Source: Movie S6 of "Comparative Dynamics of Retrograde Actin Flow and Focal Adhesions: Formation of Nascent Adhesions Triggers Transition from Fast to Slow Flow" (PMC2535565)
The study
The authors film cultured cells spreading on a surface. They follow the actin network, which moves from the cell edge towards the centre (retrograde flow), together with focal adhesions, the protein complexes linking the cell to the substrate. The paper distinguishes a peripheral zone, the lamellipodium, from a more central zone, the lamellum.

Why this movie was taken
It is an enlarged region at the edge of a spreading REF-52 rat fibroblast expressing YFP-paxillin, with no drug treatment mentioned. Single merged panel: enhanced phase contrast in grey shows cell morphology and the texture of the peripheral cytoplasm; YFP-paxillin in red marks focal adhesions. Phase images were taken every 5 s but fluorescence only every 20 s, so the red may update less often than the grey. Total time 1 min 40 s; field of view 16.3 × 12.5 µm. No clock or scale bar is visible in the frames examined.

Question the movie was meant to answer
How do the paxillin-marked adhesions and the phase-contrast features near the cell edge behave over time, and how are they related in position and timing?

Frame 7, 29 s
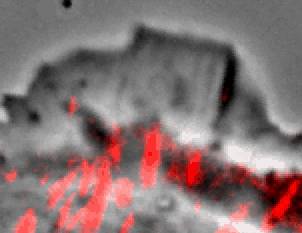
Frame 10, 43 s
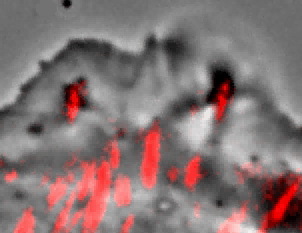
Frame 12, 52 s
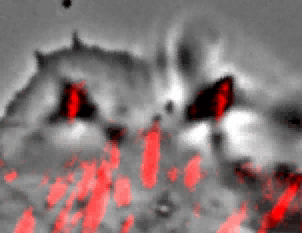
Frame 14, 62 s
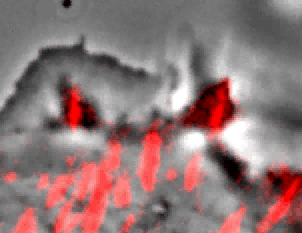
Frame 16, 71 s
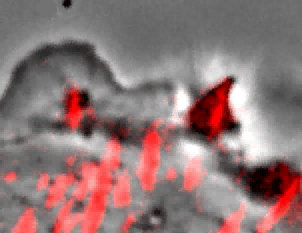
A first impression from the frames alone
Paxillin appears before heavy phase-dark material at three successive new adhesions, so adhesions may seed the densities. Seen: paxillin streaks appear at 19 s in both flanks and at 76 s ahead of the first anchor. Heavy dark material collects on them only later: clearly by 33-38 s at the first, 29 s at the second, and 81 s at the third. The cap then spreads sideways and inward while the two mature streaks keep their outer ends. Known: adhesions can couple to flowing actin and slow it. Inference: an adhesion acts as an obstacle on which inward-moving network condenses, so a new lamellipodium rear border is seeded by adhesions rather than the reverse. Limits: paxillin is sampled about every 20 s, a faint rib preceded the second streak, and a small actin condensation could be invisible in phase contrast.

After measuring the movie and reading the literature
Dark material piles up at newborn cell anchors
At the three new anchors followed near the edge of one spreading cell, dense-looking material gathered within seconds after the anchor protein was first seen, which is what the source paper itself reports from this movie.

As a cell spreads it pushes out a thin, fast-flowing sheet, the lamellipodium, and founds new anchors inside it. The first reader saw paxillin, an anchor protein, appear at three places before heavy dark material gathered, and proposed that anchors seed the dark border between fast and slow flow. The tests that would settle the cause, fast paired imaging of paxillin and actin or a local block of adhesion, are not available here.

The order is real for heavy material at 3 of 3 sites in this one cell. Paxillin is refreshed only every fourth frame. At the left anchor it is present at 15 s while the phase image is at background grey (111 against 114); the site is at 76 by 25 s and black by 45 s. At the right anchor paxillin is present at 15 s and the site turns black at 25 s. At the third, paxillin appears at 75 s and a black spot at 80 s. Few paxillin-free places darken so: at most 2.5% of pixels within 25 s.

The stricter claim, paxillin before any condensation, is clear at only 1 of 3. A faint rib marks the right site before paxillin. A faint band accompanies paxillin at the third, and its heavy spot sits beside the streak. Folding or ruffling probably adds to the right-hand body.

Movie S7 repeats the pattern once, though a small cap is there from paxillin's first frame. S8, which shows actin, agrees at the middle threshold, but four sites reverse at the lowest and the channels correlate at 0.81. Heavy caps are not general: 8 of 63 small candidate spots in S9 and 3 of 12 in S5 turned dark, and two S5 candidates were darkening before paxillin. The claim is therefore kept to the four anchors followed.

The best explanation is that these anchors grip and stall flowing actin, which then jams. That the dark material is actin, and that the anchor causes it, is inferred.

None of this is new. The source paper describes 'accumulation of phase dense material at the site of adhesion' within seconds of detecting the nascent adhesion, citing this very movie. Fig. 2 shows it, Fig. 5 draws the cycle, and the Discussion proposes entanglement of arriving filaments. The paper also reports that stopping fast flow abolishes nascent anchors, so 'rather than the reverse' is too strong. What remains is a set of lags and one rib-first site.

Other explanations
1. Reciprocal or common cause (about 18%): a rib, microspike or edge pause comes first, helps paxillin assemble, then thickens. For: B, two S5 candidates, and the paper's finding that cytochalasin D abolishes nascent adhesions. Against: nothing dark at A at 10-20 s.
2. Ruffling, height or folding makes the dark body (about 12% alone, probably contributing). For: edge blur and a dark ridge towards the edge at B at 25-30 s; compact dark regions without paxillin, e.g. near x33, y120 at frames 7-9. Against: dark bodies stay on paxillin at A and B for more than 50 s.
3. Sensitivity difference: fluorescence may detect an adhesion before thin actin shows in phase. Not excluded for the first actin; sparse paxillin sampling can only delay paxillin, so the order for heavy material stands.
4. Overlay artefact: extent of red haze may depend on display, but grey measurements give the order.
5. Coincidence with passing dark features: unlikely, 0-2.5% of paxillin-free pixels darken in 10-25 s.

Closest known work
Nearest: PMC2535565 (source, opened): same movie, observation and mechanism. Left as new: only the per-site lags, the third streak and the early rib at B.
PMC8553091 (opened for passages): filament-level lamellipodium model with adhesions as drag zones, cites the source; simulation, no paxillin/phase timing.
PMC4167701 (opened for passages; abstract opening): filopodia-shaft adhesions mature depending on nearby lamellipodia; relevant to the rib at B; no phase-dense cap in the passages read.
PMC3206032 (not opened, abstract opening): integrins engage downstream of ventral F-actin waves, the reverse order in another structure.

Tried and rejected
Overlay artefact as cause of the order: rejected. Duplicate frames as cause: only first and last pairs. Chance darkening: rejected by random-site check. Dark material only where paxillin is: rejected. S8 as a clean order test: rejected (channel correlation, post-selection, thresholds). Generality to all nascent adhesions: not supported by S9 (8 of 63) or S5 (3 of 12), whose automatic candidates include spots that may not be lamellipodial; S5 scoring found only 7 refresh frames. S10 as absence control: not possible without paxillin. Flow speed at the S6 anchors: not measured.

